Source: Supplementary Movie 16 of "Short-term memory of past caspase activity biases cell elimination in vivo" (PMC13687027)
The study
The authors use live imaging and optogenetics in the pupal notum of Drosophila, a single-layer epithelium on the back of the thorax, to ask what decides whether a cell with active caspases dies or survives.

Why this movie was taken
Diap1 is an inhibitor of apoptosis, and the authors follow its protein level after a sublethal caspase pulse. The pupa (about 20 h after pupal formation) expresses optoDronc, a blue-light-activated caspase-9, and the membrane marker mCD4-mIFP, both under pnr-Gal4; Diap1 is tagged with mScarlet at its own gene. Panels: left, mcd4-IFP (grey); middle, DIAP1-mScarlet (grey); right, merge (IFP green, Diap1 magenta). Early on, a cyan box around the lower half and the label "optoDronc pulse" appear to mark the light-exposed half; the other half would be the internal control. The printed clock runs from 5 to 360 min, about 5 min per frame. Images are probably local z-projections with anterior left, as in the paper's other movies. Scale bar length is not given for this movie.

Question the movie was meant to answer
How does Diap1 level behave over time in the exposed half compared with the unexposed half?

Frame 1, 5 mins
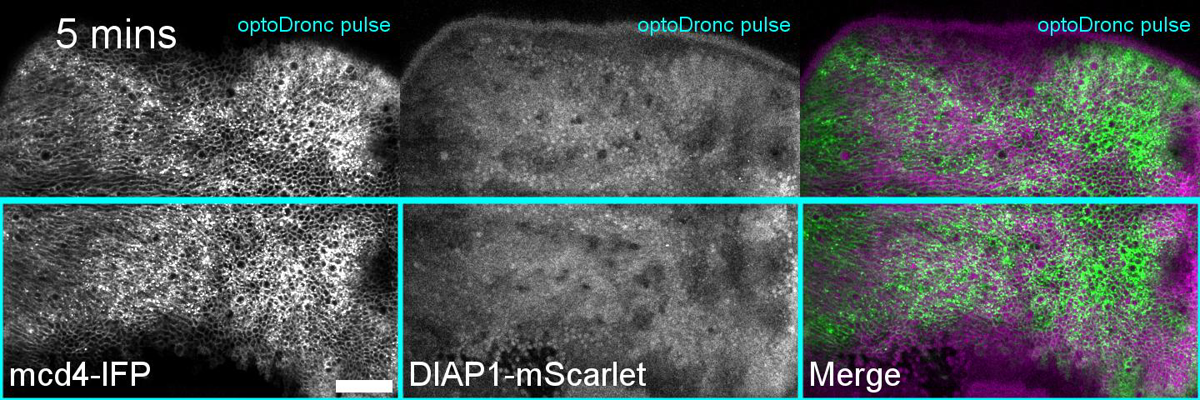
The pupal notum is a one-cell-thick epithelium that normally removes some of its cells by caspase-dependent extrusion while neighbours close the gap and keep the barrier sealed. From other work, Diap1 holds this process in check: it binds the initiator caspase Dronc and effector caspases, and as a ubiquitin ligase helps inactivate them. Death signals such as Hid and Reaper trigger Diap1 breakdown, so a cell's fate depends on the balance between active caspases and a short-lived inhibitor that must be constantly resynthesised. Blue light clusters optoDronc to activate it; a sublethal pulse in one half asks whether surviving cells end up with less Diap1, more, or the same.

At 5 min the sheet is intact on both sides, with continuous mCD4-mIFP outlines and no obvious wave of extrusion. The membrane marker fades laterally where pnr-Gal4 expression ends, whereas Diap1-mScarlet, made from its own gene, continues beyond it. Marker level is patchy and strongest posteriorly, so optoDronc dose probably varies between cells too. Large rounded cells are probably dividing or sensory precursors. Diap1 is diffuse and broadly similar in the two halves, giving a near-matched baseline: any early caspase activity has not visibly changed its level.

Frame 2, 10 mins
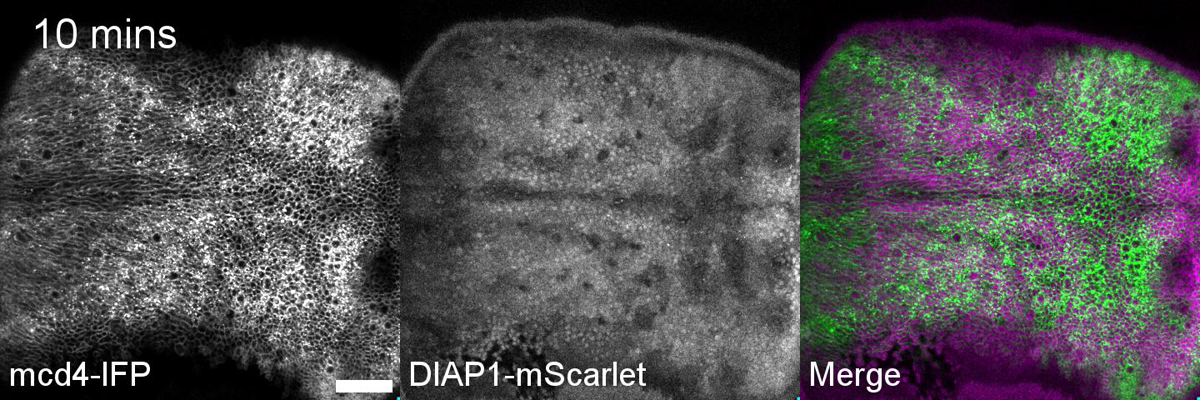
The pulse is probably over, since its label and box are gone, and the epithelium has not visibly responded. The mCD4-mIFP outlines stay continuous across both halves, with no cluster of shrinking cells, so any Dronc activated so far has not triggered widespread extrusion. Diap1-mScarlet is diffuse and almost equal on the two sides, the exposed half averaging about 3% below the control. That is not surprising: Diap1 half-life is reported at roughly half an hour in other fly cells, so a change in its synthesis or breakdown would barely register in five minutes, and slow mScarlet maturation would further delay any visible rise.

The box edge had hidden the dorsal midline, which shows that the comparison is between left and right halves of one notum. Anteriorly, midline cells are stretched along the body axis and lie in a band with about two thirds of the neighbouring Diap1 signal; fainter weak patches already flank it on both sides. In other work, the midline has a high rate of caspase-dependent extrusion (PMC9233712), so less Diap1 could fit, but tissue folding or projection depth could also dim it. Another notum in this study, with no pulse marked, has the same weak midline, so the pulse need not be its cause.

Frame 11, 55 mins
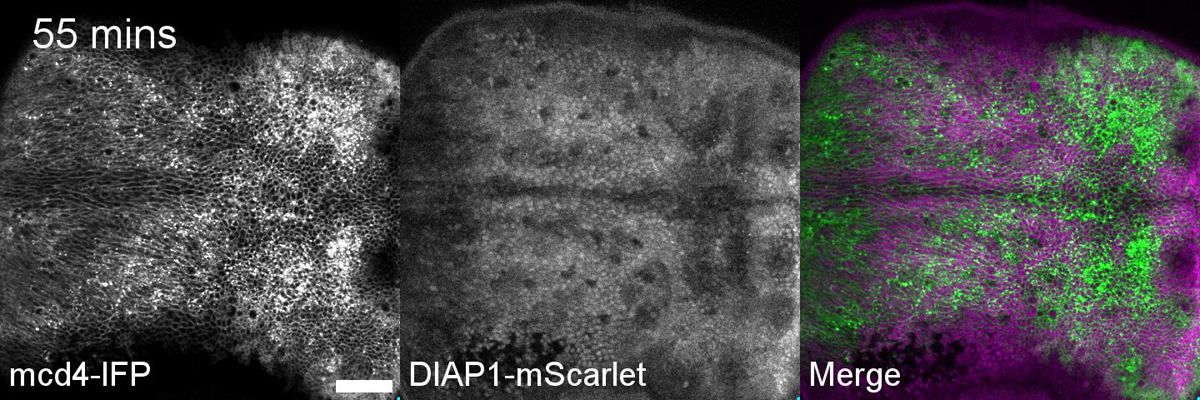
The exposed half has come through the first 45 min after the pulse without losing Diap1 relative to the control. Diap1-mScarlet has slipped by only 7 to 8% in both halves, and the exposed average stays about 4% below the control, as at 10 min. If caspase activity had strongly accelerated Diap1 breakdown or stopped its synthesis, a protein with a half-life near 30 min should by now be well below the control side. The small shared decline cannot come from a pulse given to one side; bleaching or normal development is likelier, since mCD4-mIFP fades too. Slow mScarlet maturation could still hide a recent rise.

The epithelium also stays continuous, with no obvious burst of extrusion on the exposed side. Scattered deaths cannot be excluded, however: in another movie from this study, mild optoDronc activation adds dispersed dying cells within the first hour, and single ones would be hard to resolve here. Cells are still remodelling: some rounded cells appear and disappear between frames, probably in mitosis. One large rounded cell in the lateral control half persists throughout, so it is more likely part of a sensory organ than dividing. The midline band of weak Diap1 also persists, marking a stable regional difference or fold rather than a pulse response.

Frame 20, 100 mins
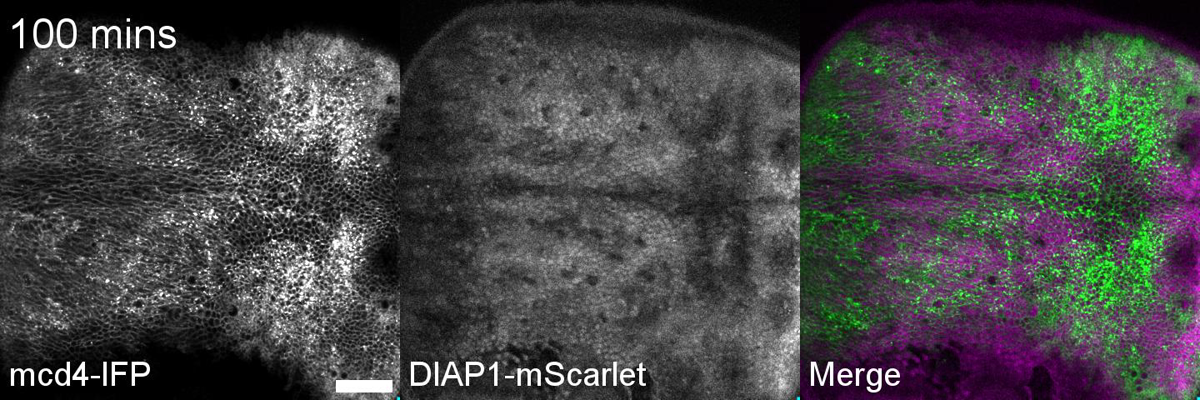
The exposed half still shows no convincing Diap1 loss or gain relative to the control: about 95 min after the pulse its average is 5% below, against 3% at the start. The signal has fallen by roughly 15% in both halves, so Diap1 is not strictly constant, but the fall is shared. Development or bleaching is therefore likelier than a caspase effect; a lasting block of synthesis in one half should show strongly by now.

Diap1 is also becoming less even in both halves, as the weak lengthwise patches beside the midline deepen. Because the control half shares this, and similar bands form in a notum from this study with no pulse marked, it probably reflects normal regional patterning.

In the exposed lateral epithelium, one large rounded cell seen at 55 and 65 min is gone by 70 min, with smaller rounded profiles in its place, probably a division. A neighbouring dark, rounded cell persists, more consistent with a sensory organ. Near the anterior midline, a compact Diap1-bright body appears at 75 min, lies several cells away at 80 and is absent at 85; another is there at 95. Neither shows matching mCD4, so they may be mobile blood cells or debris rather than extruding cells, but this is a guess. No extrusion burst is evident.

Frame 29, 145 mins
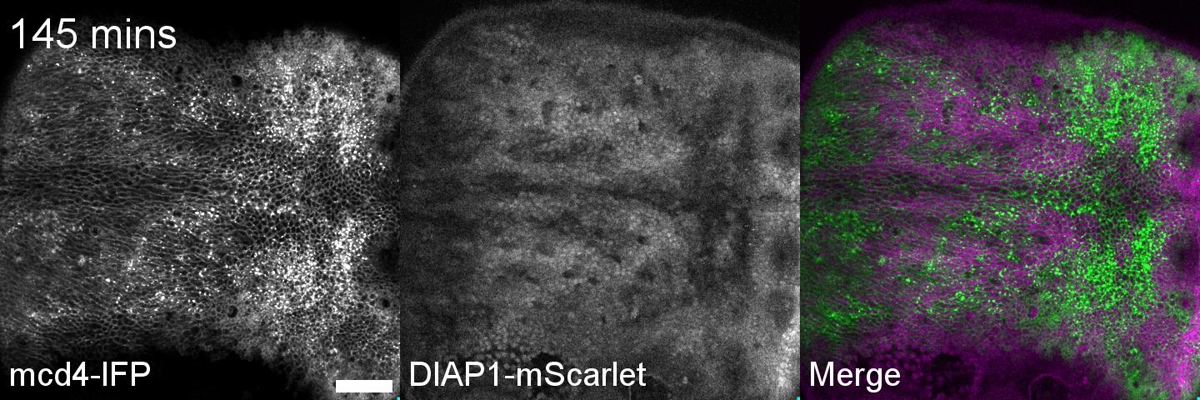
Diap1 in the exposed half still follows the control about 140 min after the pulse. Both halves have now lost about a fifth of their Diap1-mScarlet signal, and the exposed average is about 7% below the control, against 3% at the start. That gap is small and varies with position, so it argues against a large lasting change in Diap1 synthesis or breakdown in exposed cells. The shared fall could be developmental or bleaching, since mCD4-mIFP also fades.

The lengthwise weak-Diap1 bands beside the midline have sharpened on both sides. This roughly mirrored pattern argues for a shared developmental cause, either regional control of Diap1 or folding that changes signal depth, rather than caspase exposure.

The epithelium stays sealed, with continuous mCD4-mIFP outlines and no extrusion cluster on the exposed side. Near the posterior midline, one strongly outlined, rounded cell stands out at 105 and 110 min, fades at 115 and is no longer distinct by 120. It may have divided or been eliminated, but its fate cannot be resolved here.

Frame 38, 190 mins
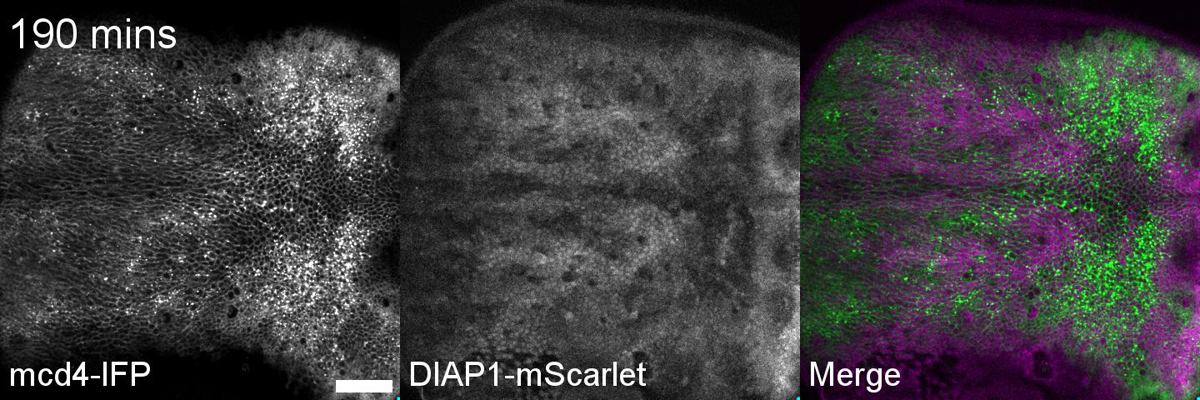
Diap1 in the exposed half keeps following the control about 185 min after the pulse. Diap1-mScarlet stands at roughly three quarters of its starting level in both halves, with the exposed average about 5% below the control. Because both sides fall together, a large, lasting pulse effect on synthesis or breakdown looks increasingly unlikely. An unpulsed notum imaged in this study also loses about a quarter of its Diap1 signal over 3 to 4 h, so the fall does not require caspase activation.

Diap1 becomes slightly more uneven within both halves, as streaks of weaker and stronger cells beside the midline contrast more. The rough mirroring again favours developmental patterning or changing tissue depth over caspase exposure.

The exposed epithelium stays sealed. Laterally, rounded cells present at 155 to 160 min are gone by 165 min, consistent with division. On the exposed side of the posterior midline, a compact body bright for both mCD4-mIFP and Diap1 appears at 150 min, is brightest at 155, shrinks by 160 and is gone by 165. Across the midline, in the control half, an mCD4-rich cluster appears at 170 to 175. Both may be dying-cell fragments, debris or blood cells carrying them; with one on each side, neither is evidence of pulse-induced extrusion.

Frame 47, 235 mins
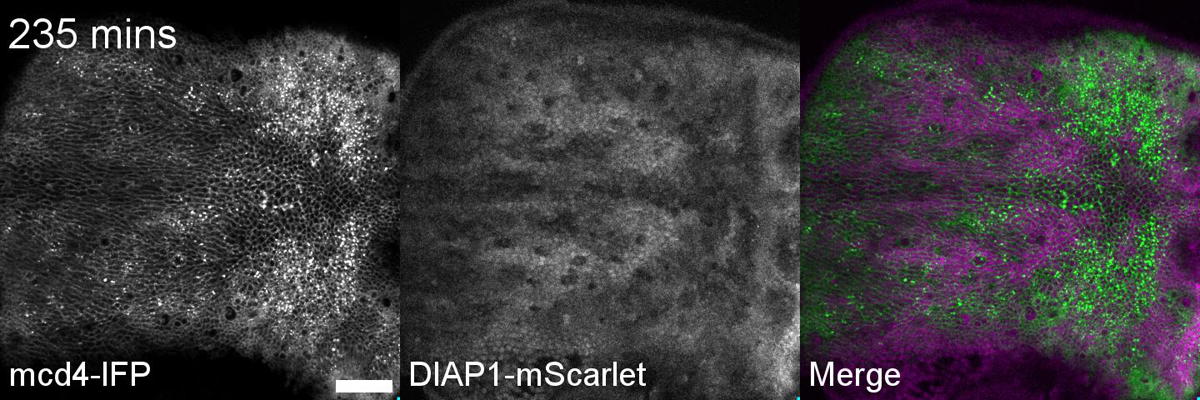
Diap1 is now equal on average in the two halves about 230 min after the pulse. Control signal still falls slowly, to about 71% of its start, while the exposed half has levelled near 73%, closing its earlier gap of about 5%. This is a small relative drift, and left and right halves of an unpulsed notum drift by a similar amount, so it is not convincing evidence of a caspase effect.

The lengthwise streaks persist beside the midline but have almost stopped gaining contrast, with a similar layout on both sides. Developmental control of Diap1 or altered tissue depth remains likelier than a memory of caspase activity.

The epithelium remains sealed, with no extrusion burst on the exposed side. A compact body bright for both markers appears at the anterior midline at 195 min and is gone by 200; a fainter, ragged mCD4-positive body without clear Diap1 lies nearby at 205. Near the posterior midline, mCD4-rich clusters brighten again in the control half at 200 and from 220 to 235, changing shape from frame to frame. They could be dying-cell fragments, vesicles or passing blood cells; their position gives no sign of a pulse effect. The persistent lateral rounded cell in the exposed half, with a curved outline inside it, still fits a sensory organ.

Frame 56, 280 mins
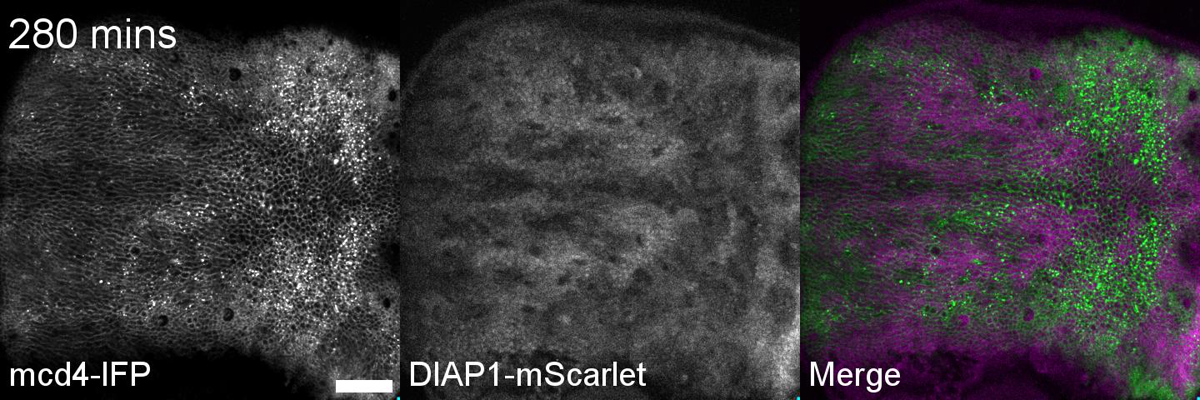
Diap1 stays similar in the two halves about 275 min after the pulse: the averages differ by about 1%, although single regions differ more in either direction. Both halves have lost about a third of their starting Diap1-mScarlet signal, the control slightly more. There is thus no visible sign that sublethal caspase activity reset Diap1 on the exposed side, while the shared decline could be developmental or bleaching.

Within both halves, the lengthwise streaks beside the midline persist but no longer gain contrast. They look somewhat more broken, as weak-Diap1 cells interrupt stronger territories. Because the two sides share this, local differences in Diap1 turnover, cell rearrangement or changing tissue depth are more likely causes than the pulse.

The epithelium stays sealed, and cell packing near the posterior midline is about the same as at 235 min, so there is no sign that cells are being squeezed or lost there. The mCD4-rich clusters in the control half nearby keep changing place: they are bright at 240, 255 and 265 min, a blurred glow drifts beside them at 265 to 275, and another cluster sits laterally at 280. Such quick, partly out-of-focus movement fits mobile blood cells or fragments near the sheet better than vesicles fixed in one epithelial cell. No extrusion burst accompanies it in the exposed half.

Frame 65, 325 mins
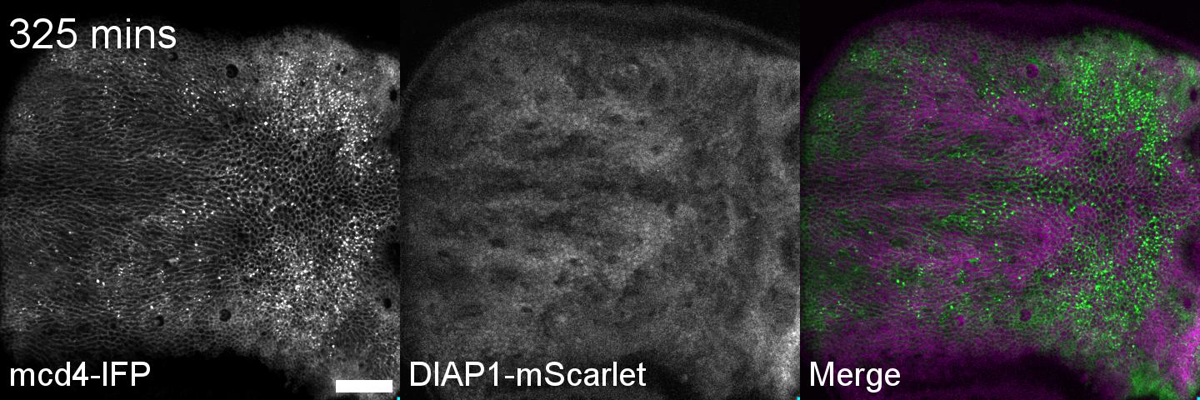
Diap1 remains similar in the two halves about 320 min after the pulse. The exposed average is about 4% above the control, having begun about 3% below: exposed signal has levelled near 70% of its start while control signal has slipped to about 66%. A shift this small, in one pupa and uneven between regions, may be tissue tilt or normal left-right variation. Any lasting effect of sublethal caspase activity on average Diap1 is therefore small. The lengthwise strong and weak territories persist in both halves with little further change, suggesting that this shared pattern is now fairly stable.

The epithelium remains sealed, with no extrusion burst. In the lateral exposed half, rounded cells stand out briefly, such as one at 285 min followed by smaller profiles at 290 and others between 300 and 315, consistent with division, while the dark rounded cell beside them persists as a likely sensory organ.

Posterior cells on both sides hold many mCD4-rich spots. These dim by 325 min only in step with the surrounding membrane signal, so the spots themselves are not being cleared; bleaching or a general fall in marker is likelier. Their wide spread inside an intact sheet makes endosomes or other vesicles carrying the marker likelier than dying-cell fragments.

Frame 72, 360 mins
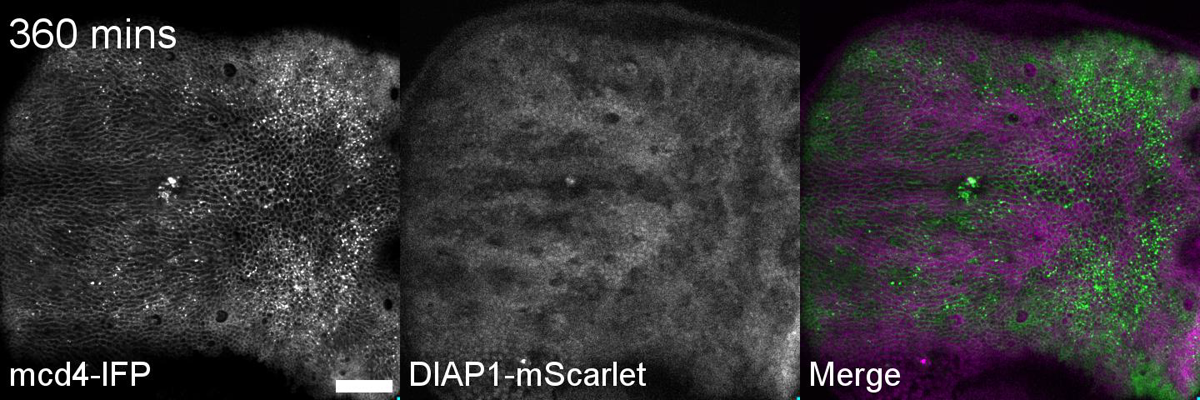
Diap1 ends the movie without a large difference between halves. About 355 min after the pulse, the exposed average is about 6% above the control, having begun about 3% below. This small shift is close to the left-right drift of an unpulsed notum in this study, so it cannot be credited to the pulse from one pupa. Over the whole movie Diap1-mScarlet falls by about 36% in the control and 30% in the exposed half. Sublethal Dronc activation has therefore left no obvious depletion or strong build-up; the larger, shared fall is developmental, bleaching or both, since mCD4-mIFP also fades by nearly half. If exposed cells do differ later in their sensitivity to caspases, the cause probably lies elsewhere than a large change in total Diap1. Cell-to-cell shifts would need tracking, and this movie has no caspase reporter to show how strongly the pulse acted.

The lengthwise Diap1 territories persist on both sides, and the epithelium stays sealed without an extrusion burst. At the midline, an mCD4-rich cluster appears at 355 min and is brighter by 360, when it includes a small Diap1-positive spot. No collapsing cell is resolved beforehand, so it may be dying-cell fragments, a blood cell carrying engulfed material or debris. One such cluster at the boundary between halves cannot be attributed to the pulse.

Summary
The pupal notum is a single-layer epithelium in which cell survival depends on Diap1 restraining Dronc and effector caspases. From other work, Diap1 is short-lived, so its level should soon reveal a lasting change in synthesis or breakdown. At 5 min, during the apparent pulse, Diap1-mScarlet is diffuse and broadly similar in both halves. By 55 min, when strong depletion should be visible, both halves have slipped by only 7 to 8%. The signal then keeps falling on both sides, to about three quarters of its start by 190 min, and ends 36% lower in the control and 30% lower in the exposed half. Because the fall is shared, it is not a one-sided pulse response; development or bleaching is likelier. Lengthwise bands of weaker and stronger Diap1, faint beside the midline from the start, deepen up to about 190 min, then persist, roughly mirrored. Meanwhile the epithelium stays sealed, rounded cells that come and go are probably dividing, and no obvious extrusion burst follows the pulse, although scattered single deaths could be missed. Sublethal Dronc activation therefore appears compatible with matched Diap1 levels and tissue integrity.

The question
Diap1 shows no convincing lasting fall or rise in the exposed half relative to the unexposed half. On average the exposed half is 3% below the control at 10 min, 7% below at 145, equal at 235 and 6% above at 360 min. This relative rise of about 9% is slow, differs between regions and comes from one pupa; an unpulsed notum in the same study drifts by about 5% between its sides. The movie therefore argues against a large, half-wide change, best seen by comparing matching positions at 10, 55, 145, 235 and 360 min. It cannot exclude a small, brief or cell-to-cell shift. The 5 min frame already lies within the pulse, so there is no true pre-pulse baseline. Without a caspase reporter, the movie also does not show how strongly the pulse acted. If exposed cells later differ in caspase sensitivity, a large change in total Diap1 is an unlikely cause.

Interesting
First, Diap1 forms mirrored lengthwise bands, faint at 10 min and strongest around 190 to 235 min. Supplementary Movie 15, with no pulse marked, develops similar bands, so they are probably normal patterning. They may reflect regional transcription or turnover that sets different death thresholds; confidence in the pattern is high, in its cause lower, since folding or depth could contribute. Imaging a neutral mScarlet reporter alongside a diap1 transcription reporter, and mapping later extrusions, would test this.

Second, Diap1 signal falls by about a third in both halves. The unpulsed notum of Movie 15 also loses about a quarter in 3 to 4 h and then partly recovers, which bleaching alone would not readily explain, so part of the fall may be developmental; confidence is moderate. Imaging less often, or comparing freshly mounted pupae of successive ages, would separate the two.

Third, compact bodies come and go near the midline: Diap1-bright ones at 75 to 95 min, bodies bright for both markers at 150 to 160 and 195, mCD4-rich clusters in the control half between 170 and 290, and a cluster with a small Diap1-positive spot at 355 to 360. They change place or shape within 5 min and occur on both sides. They could be dying-cell fragments, blood cells with engulfed material or debris; confidence is low. A caspase reporter, a hemocyte marker and full z-stacks would distinguish them.

